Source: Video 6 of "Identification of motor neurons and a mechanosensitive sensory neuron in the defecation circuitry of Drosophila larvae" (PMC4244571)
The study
The authors film gut and anal movements in living Drosophila larvae and examine the nerve cells connected with them, using calcium imaging, light activation, recordings, cell ablation and mutants.

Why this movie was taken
It looks at one neuron beside the anal slit, called the ASN, in a wild-type larva. Its cell body lies on the anterior side of the slit and its dendrites surround the slit. PPK-Gal4 drives the calcium sensor GCaMP5, which gets brighter when calcium rises; PPK-Gal4 also labels other neurons. By the general methods, an intact third-instar larva, kept on sucrose beforehand to clear its gut, is lightly pressed under a cover glass and imaged by confocal microscope (20x). No stimulus is mentioned; the anus moves by itself. One panel in false colour, apparently dark blue for low signal through cyan to green and beyond for higher. Only a clock is printed: 0 to 216 s over 241 frames, about 0.9 s apart. Structures are unlabelled, orientation and scale are not given. The body may shift, and movement or focus can also alter brightness.

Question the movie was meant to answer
Does the calcium signal in this neuron change over time, and if so, where, and how does it relate to movements of the anal slit?

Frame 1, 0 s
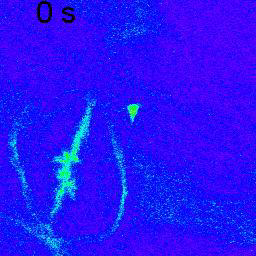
The ASN is a sensory neuron whose dendrites surround the anal slit, so it is well placed to register the slit's opening and closing. In the larva, hindgut and anal muscles work together to expel gut contents, and feedback from the slit could tell the nervous system that the exit is moving. GCaMP5 reports calcium inside the neuron, which normally rises when channels open or the cell is excited. The experiment therefore asks whether calcium changes with spontaneous slit movements, and whether it does so in the soma, the dendrites or both.

The slit is probably the long, narrow band with short side projections, and it looks closed, since its lips lie together as a thin seam rather than a widened area. Its signal may combine ASN dendrites with cuticle autofluorescence, which one frame cannot separate. The faint curved lines flanking it are probably cuticle folds or anal pad borders. The compact, tapering body beside one end of the slit is the best candidate for the ASN soma, which would make that the anterior side. It already shows moderate signal, but this is only a starting level: GCaMP5 amount, focus and calcium all contribute. No response can be claimed yet, and later changes must be judged against movement.

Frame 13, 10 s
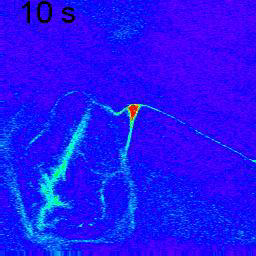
The ASN fires up abruptly, just after the anal region starts to move. Its calcium signal stays flat while the tissue is still. In the last frame before the rise, at 9 s, the slit shortens, its side projections lengthen and the flanking folds spread by about a tenth, while the soma is barely brighter. One frame later the soma rises to near the top of the scale, and the neuron's processes emerge: dendrites reaching around the slit and a thin, unbranched process leading away, probably the axon. This confirms the soma's identity. The slit band does not brighten with it, so a general brightness change is unlikely, though tissue movement may help bring fine dendrites into focus. The movie appears to have been realigned frame by frame, so the soma's fixed place in the view does not show that it stays still.

The slit now lengthens and swings away from the soma, and the folds lie about a fifth farther apart than at rest, but no clear gap shows that it has opened. Deformation probably stretches the dendrites, opening mechanically gated channels and then voltage-gated calcium channels. Its lead of about 0.9 s over the main calcium rise fits movement driving the neuron, although sensor lag adds to the delay. The slit band's unchanged signal suggests mostly cuticle autofluorescence rather than ASN dendrites.

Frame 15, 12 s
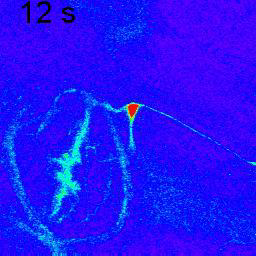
The ASN stays strongly excited while the tissue around it recoils. The soma remains at the top of the GCaMP5 scale throughout, so any further rise would be hidden. The flanking folds stay fully spread until 11 s, although the slit's far end has by then begun to swing back toward the soma's side; by 12 s the folds have returned most of the way to their resting spacing. This looks like relaxation as muscle pull eases. The slit still shows no clear gap.

Soma calcium therefore does not simply follow tissue position at each moment. It probably outlasts the stretch because calcium clearance and GCaMP5 decay are slow, though some load on the dendrites may remain. The dendrite running along the slit now shows only its proximal stretch, and its finer branches fade. Thin processes can clear calcium faster than a soma, but these branches moved with the tissue, so loss of focus is at least as likely.

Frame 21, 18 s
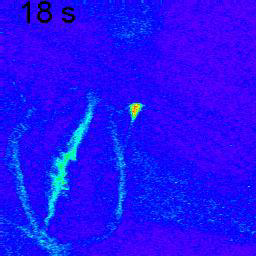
The ASN is recovering: calcium is being cleared from its thin processes first and its soma last. The axon drops almost to background within about a second of 12 s, the dendrites fade over the next few seconds, and the soma leaves the top of the scale only around 17 s, still well above its starting level. From 12 to 15 s the slit and folds stay close to their resting positions and the slit band stays as bright, so clearance now explains the fading better than the loss of focus I had favoured equally. Thin processes have more membrane per volume, so pumps and exchangers empty them quickly; the soma also started above the scale's limit, which hides its early decline.

Around 16-18 s the slit makes a second, smaller excursion: it lengthens and swings part-way outward again, the far fold following it while the fold nearest the soma moves slightly inward. The tissue thus shifts more than it spreads. Soma decline pauses only briefly near 16 s and the axon does not reappear, so this shift probably loads the dendrites too little to excite them, or the neuron is still less responsive. Because the main recoil at 11-12 s came before most of the fading, this episode cannot show whether the ASN adapts to a held stretch.

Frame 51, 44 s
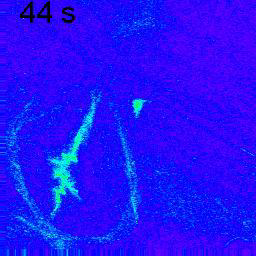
The ASN finishes recovering and then rests until the anal region starts to move again. Its soma calcium drops most between 18 and 22 s, eases further until about 31 s, then stays at a moderate level slightly below the start, with the axon and finer dendrites nearly invisible. The slit settles by about 20 s and then holds almost the same shape until the last frame of this interval, so the decline reflects pumps and exchangers restoring resting calcium, plus the sensor's own decay, more than continuing movement.

At 44 s, within a single frame, the slit shortens, its side projections lengthen and the flanking folds spread by roughly 15%, probably as muscles pull again. The soma shifts slightly but does not brighten; the short process at its corner is a little clearer, which could be focus or an early calcium rise. As at the first onset, deformation is visible before any clear soma response. That fits movement driving the neuron, with a threshold or short delay, and argues that displacement alone does not create the signal. The slit still shows no clear gap.

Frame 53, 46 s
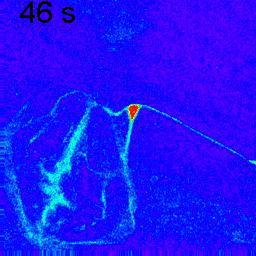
The ASN fires a second time, again with an abrupt, cell-wide rise in calcium. At 45 s its soma has only begun to rise, with hints of the axon and proximal dendrite. One frame later the soma reaches the top of the GCaMP5 scale, and the axon, two main dendrites and finer branches around the slit appear together. The slit band dims slightly as this happens, so a general brightness change cannot explain the rise, and autofluorescence remains its likelier source.

Anal movement had been under way for only about two frames, and the slit now lengthens and swings outward, probably stretching the dendrites. The order repeats the first episode: the slit first puckers and the folds spread, then the slit swings out as the soma saturates. A lag of 1-2 s leaves room for a strain threshold, but channel opening, calcium build-up and sensor kinetics could produce it too. Dendritic channels probably depolarise the cell, with voltage-gated calcium entry spreading the signal, but sampling is too slow to show where it starts. The slit still shows no clear gap.

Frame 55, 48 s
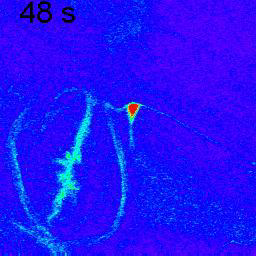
The ASN's excitation is already waning in its processes as the anal region relaxes, while its soma stays saturated at the top of the GCaMP5 scale. By 47 s the slit has swung back toward the soma, straightened and shortened its side projections, and the flanking fold has moved inward, probably because muscle tension is easing. The finer dendrites fade with that movement, but the axon is still clear at 47 s and nearly gone at 48 s. Little else changes between those two frames, so its dimming suggests calcium clearance, as after the first response. The dendrites moved with the tissue, so lost focus may contribute there.

As in the first episode, recoil comes about a frame before most of the axon's fading, so neither episode can tell adaptation to held stretch from simple release of load. A brief response around the movement fits both.

The fold has now separated from the dendrite, so the far part of one "main dendrite" at 46 s was probably the fold lying in line with it.

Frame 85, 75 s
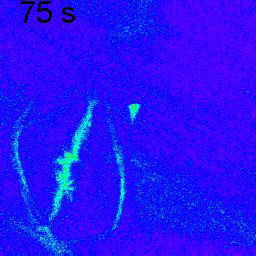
The ASN recovers from its second excitation and returns to rest while the anal region stays nearly still. Its remaining processes go first: by 53 s the axon is lost in background and only traces of the proximal dendrites remain. The soma has by then dropped below the top of the GCaMP5 scale; it falls further by 57 s, then slows to a moderate plateau from about 62-66 s. The slit keeps almost the same shape and brightness throughout, so this decline again mainly reflects calcium removal by pumps and exchangers, plus the sensor's own decay. The flanking folds fade slightly, perhaps through a small focus drift, but far less than the soma.

Recovery takes roughly 15-20 s from onset, much as in the first episode, and ends near the same resting level, so neither response left an obvious lasting calcium load. With no anal movement the neuron stays quiet, which again fits excitation by movement, though two episodes remain a correlation.

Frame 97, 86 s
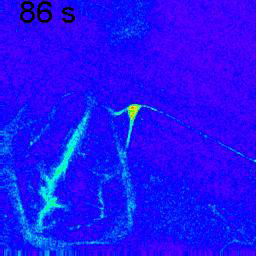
The ASN rests until 85 s, then fires a third time. Its soma calcium stays at the resting plateau while the slit holds its shape; in the next frame, at 86 s, the soma reaches the upper part of the GCaMP5 scale, and the axon, both proximal dendrites and finer branches near the slit emerge. The soma is not uniformly at the top, so this is either a rise still under way or a smaller response.

The anal region deforms in the same frame, probably through muscle contraction: the slit's far end swings away from the soma and the flanking folds spread, widening by almost a fifth the tissue where fine dendrites lie. That should stretch them, although movement may also bring some into focus. The slit band dims slightly, which supports a true calcium rise.

No frame catches deformation before this response, unlike the second, so the whole onset took less than about a second. The folds are already as widely spread as at other peaks while the soma is still below its maximum, which again fits movement leading calcium. The slit still shows no clear gap. Onsets near 10, 45 and 86 s suggest recurrent contractions, with the neuron responsive again each time.

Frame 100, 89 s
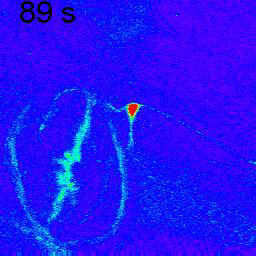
The ASN's third response peaks and begins to fade as the anal region recoils. The soma reaches the top of the GCaMP5 scale by 87 s, so 86 s caught a rise under way, not a smaller response. The folds spread no further between those frames while the soma, axon and branches brighten, so most of the deformation preceded the calcium peak. This fits movement driving the neuron, although channel opening, calcium build-up and sensor lag could all add delay. At 87 s one dendrite reaches the slit's near end, apparently continuing into an arch onto its other side, while another branches toward the slit.

By 88 s the slit's far end swings back and crumples, and by 89 s the folds have returned close to their resting spacing, probably as muscle pull eases; no clear gap appears. Fine branches fade with this movement, perhaps partly through lost focus. The axon stays clear until 88 s and dims sharply by 89 s, again suggesting rapid calcium clearance while the soma remains saturated.

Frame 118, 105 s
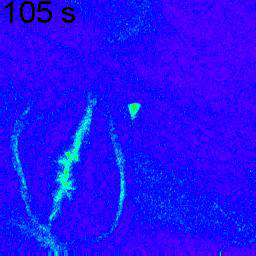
The ASN clears its third calcium load and returns to rest while the anal region stays nearly still. The axon and the dendritic arch around the slit's near end are almost lost by 91 s, and the proximal dendrites shrink to traces over the next several seconds. The soma keeps a core at the top of the GCaMP5 scale at 91 s, drops below it by 94 s and slows toward its moderate plateau from about 99 s. The arch fades with the neuron while the slit band remains, which supports its being ASN dendrite rather than cuticle.

The slit and folds are back in the resting form they had before the response, short side projections included. The calcium tail thus outlasts the visible deformation by many seconds, although the actual load on the dendrites is unseen. Pumps, exchangers and sensor decay probably set the time course, again about 15-20 s from onset. Three similar recoveries show no obvious build-up of resting calcium or progressive loss of responsiveness, although scale saturation hides differences in peak size.

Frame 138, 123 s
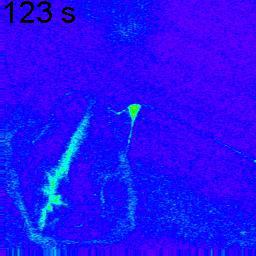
The ASN completes its recovery, rests through 122 s, then begins a fourth response. Until then the slit holds its shape while soma calcium eases slightly below its 105 s level, so recovery has a slower tail than my 15-20 s estimate allowed. The flanking folds also fade a little, so slight focus drift may contribute.

By 123 s the soma has brightened, and the axon, both proximal dendrites and faint finer branches beside the slit are visible. The soma remains below the top of the GCaMP5 scale, so this may be a rise still under way, as at 86 s, or a weaker response. In the same frame the folds are already spread by almost a fifth, about as far as at earlier peaks, and the slit's far end has swung away from the soma, with no clear gap. Muscle pull is probably stretching the dendrites again, and deformation close to its full extent with calcium only part-way up suggests that movement leads. This fourth pairing, about 37 s after the last, strengthens the link with recurrent anal movements but remains correlational.

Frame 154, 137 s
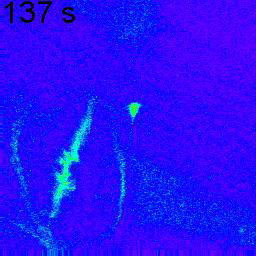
The ASN completes its fourth response and recovers as the anal region recoils. The soma reaches the top of the GCaMP5 scale by 126 s, so 123 s caught a rise under way rather than a weak response. The axon is clear, and one dendrite continues past the slit's near end into an arch along its opposite side, while finer branches light up on the soma's side. This shows calcium rising in dendrites on both flanks, as expected of an arbor that surrounds the slit.

By 126 s the slit's far end has already swung partly back and its side projections have returned, probably as muscle pull eases, so high calcium again outlasts the strongest visible deformation. The folds move further inward by 127 s, when the axon has nearly vanished and the dendrites are dim; the soma then declines more slowly, nearing its resting plateau by 135-137 s. Slit shape barely changes after 130 s, so this later decline mainly reflects calcium removal and sensor decay. The slit still shows no clear gap.

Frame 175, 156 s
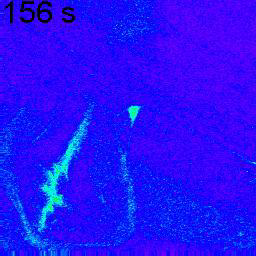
The ASN finishes its fourth recovery and rests until the anal region suddenly moves again at 156 s, so far with little calcium response. Soma calcium loses its last brighter core by about 144 s and then holds level, while the slit and its side projections keep their shape through 155 s, so pumps and exchangers have restored resting calcium in a still tissue.

In the single frame to 156 s the flanking folds spread by about a fifth and the slit's far end swings away from the soma, probably as muscles pull. The soma shifts slightly with the tissue and is at most a little brighter, and no clear proximal dendrites emerge from it. As at 44 s, visible deformation comes before any strong calcium rise, here at nearly full extent, so a delay of up to a frame between movement and signal is enough to explain it and displacement alone does not create the signal. Short faint streaks beside the slit could be dendrites or cuticle creases, and the thin process appearing far from the soma may belong to another PPK-Gal4 neuron or be part of the axon. The slit shows no clear gap.

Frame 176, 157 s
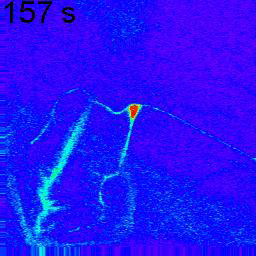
The ASN fires a fifth time, and calcium rises throughout the cell within about one frame. Its soma jumps from resting level to the top of the GCaMP5 scale. The axon appears along its length, together with the dendrite arching around the slit's near end to the opposite flank and the branched dendrite on the soma's side. The streaks on both flanks at 156 s lie where these branches now brighten, so they were probably dim dendrites already near focus, and the distant process fits the axon's path. That makes a true calcium rise likelier than fine processes simply moving into focus.

Anal movement is still under way: the slit shifts farther from the soma and loses many of its side projections, probably as muscle pull stretches its lips and the surrounding dendrites. Deformation was visible before this response, as in the second episode, which again suggests a strain or speed threshold, or a short delay. The slit still shows no clear gap, and the slit band does not brighten with the neuron.

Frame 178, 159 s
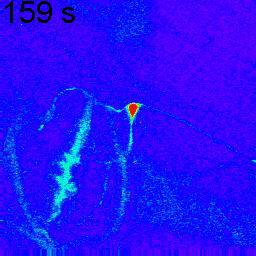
The ASN's fifth calcium response starts to fade as the anal region recoils. By 158 s the slit's far end has already begun swinging back toward the soma and its side projections are returning, while the axon and branches remain clear; by 159 s the folds have moved inward, probably because muscle pull is easing, the finer dendrites have dimmed sharply, and the axon is fainter but still visible. Relaxation therefore begins before most of the fading. Part of the dendritic loss may be focus, since these branches move with the tissue. The soma stays saturated.

The dendrite on the soma's side gives the most direct hint of strain so far: the span from soma to first branch is longest at 157 s and about a fifth shorter by 159 s, as a stretched process would be on release, though tilting out of the focal plane could mimic this. Its fine continuation at 158 s appears to curve toward the slit's far end, fitting an arbor that nearly encircles the slit. The slit still shows no clear gap.

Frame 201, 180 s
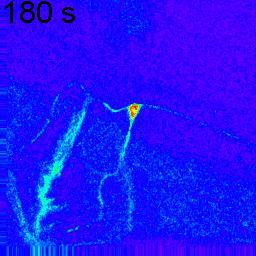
The ASN clears its fifth calcium load, rests, and fires a sixth time at 180 s. Soma calcium drops below saturation by 162 s and falls quickly until about 166 s, then more slowly to its lowest level by 176 s, while slit and folds barely move. This again suggests calcium removal and sensor decay in still tissue.

At 179 s the folds spread by about a tenth while the soma is still at rest. One frame later the soma, axon and dendrites on both flanks have brightened as the slit lengthens, loses most side projections and swings away from the soma, and the folds lie almost a fifth farther apart. Deformation thus again precedes calcium. The dendritic span from soma to first branch is again longer than during recoil, supporting stretch, though focus could contribute; its curved side branch shows that strain need not be uniform. The slit band looks broader and flatter than at earlier peaks, perhaps as its lips begin to part or because it moves during the scan, but no clear gap appears. The soma is not uniformly saturated, so calcium may be rising, already falling or peaking lower.

This onset comes only about 23 s after the last, so the 35-40 s spacing is not a fixed rhythm; the ASN probably follows irregular anal movements.

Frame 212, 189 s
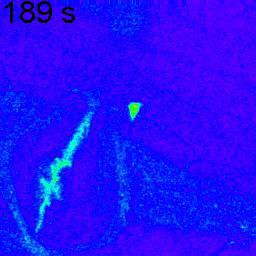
The ASN's sixth response peaks and then fades while the anal region stays pulled outward. The soma saturates within a frame of the uneven signal first seen at 180 s, so that signal was a rise still under way, and the arch around the slit's near end is brightest then, with the slit at its farthest. By 181-182 s the slit has swung only part-way back and regained side projections. Unlike after earlier responses, the folds remain nearly as far apart as at the peak until about 186 s, and the slit is still tilted away from the soma at 189 s.

Calcium nevertheless falls on its usual course: by 183 s the axon is nearly lost and the dendrites are only traces, and the soma drops from saturation to a moderate level by 189 s. A tissue held outward therefore does not hold calcium up. This favours a neuron that responds to movement or adapts to steady load, as the larval dbd stretch neuron does in part: its receptor potential is largest while stretch is increasing (PMC4506125). Unseen release of the dendrites could also explain it.

The dendrite from the soma toward the slit's near end is kinked already at the farthest swing, while the flank dendrite is at its longest, so the kink is not a sign of recoil; strain probably falls more on the flank branch. The slit shows no clear gap.

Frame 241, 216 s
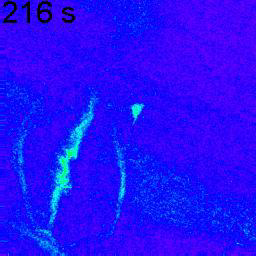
The ASN completes its sixth recovery and stays quiet to the end, even though the anal region keeps moving. Soma calcium settles to a low plateau by about 203 s and does not rise again. The folds draw in to near their resting spacing by about 191-196 s, although the slit is still displaced; they spread again by roughly 10-13% between 197 and 203 s, and from about 207 s the slit, far fold and finally the whole region return almost to their resting positions. This probably reflects slowly changing muscle tension, with some shift of focus as the folds blur and sharpen. The whole view jumps for one frame at 208 s without changing shape, which looks like a realignment slip. A short process at the soma's tip reappears at 216 s, but without a somatic rise this is more likely focus than excitation.

All six responses accompanied fast outward deformation in which the folds spread by almost a fifth or more. The smaller spread at 197-203 s evokes none, nor does the inward return. This fits a sensor that needs enough strain, or fast enough strain, rather than one reporting slit position, though the two are not separated here. The pairing remains correlational, and without a clear gap, slit opening itself is unproven.

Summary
The ASN behaves like a strain sensor wrapped around the anal slit. When surrounding tissue is pulled outward, probably by muscle, its dendrites appear to stretch, and calcium rises in dendrites, soma and axon. Six responses began near 10, 45, 86, 123, 157 and 180 s. In each, the slit's far end swung outward, the flanking folds moved almost a fifth or more farther apart, and the soma reached the top of the GCaMP5 scale. The dendrites lit up on both flanks, including an arch around the slit's near end (46, 157 s).

In the first five episodes the tissue recoiled within about 2-3 s; the axon and fine dendrites dimmed just after, while the soma stayed saturated longer (89 s) and needed about 15-20 s or more to approach rest. After the sixth, the tissue stayed pulled outward until about 189 s, yet calcium fell as usual. Stretch-gated channels followed by voltage-gated calcium entry would explain the responses, but this movie does not show channels. In the same paper's companion movie of a nompC mutant, the slit opens wide and the ASN soma does not brighten, which points to the NOMPC channel.

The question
Yes, the calcium signal changes repeatedly, in the soma, dendrites and axon. The movie answers "whether" and "where" clearly: compare rest at 0 and 216 s with excitation at 46 and 157 s. The soma and axon brighten while the slit band does not, so movement or focus alone cannot explain the rise. The view appears to have been realigned on the tissue, so the soma's steady position is not evidence in itself.

The relation to anal movement is answered only partly. All six responses accompany fast outward deformation. In five, the folds are already spread in a frame where the soma is still at or only a little above rest (9, 44, 123, 156, 179 s), so movement leads the main calcium rise by roughly 1-2 s, part of which may be sensor lag. However, the slit shows no clear gap or lasting widening, whereas the open slit in the nompC movie more than doubles its area; slit opening is unproven here. Sampling at 0.9 s cannot show where calcium starts, and saturation hides peak size. Causation needs controlled stretch.

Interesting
1. Held or smaller deformation does not keep the ASN active. Calcium falls at 181-189 s while the folds stay spread, and a spread of about 10-13% at 197-203 s evokes nothing. This could mean adaptation, a strain or speed threshold, or dendrites that slip free of load. Moderately sure; focus changes in the last part. Test with calibrated probe displacements of different speed, size and duration.

2. The axon and fine dendrites lose calcium signal well before the soma in every episode. Thin processes may clear calcium faster, leaving the soma as a slow record of a brief event. Fairly sure for the axon, less for moving dendrites; somatic saturation prevents comparing rates. Test with faster volumetric imaging, a calcium-insensitive reference and reduced calcium-pump function.

3. Strain looks uneven across the arbor. The flank dendrite's span from soma to first branch is about a fifth longer at the outward swing than after recoil (157, 159 s), while the branch to the slit's near end stays curved or kinked at 180 s. Perhaps only some branches are stretched enough to open channels. Low to moderate confidence, since depth is unseen. Test with fast volumetric imaging of a membrane marker beside GCaMP.

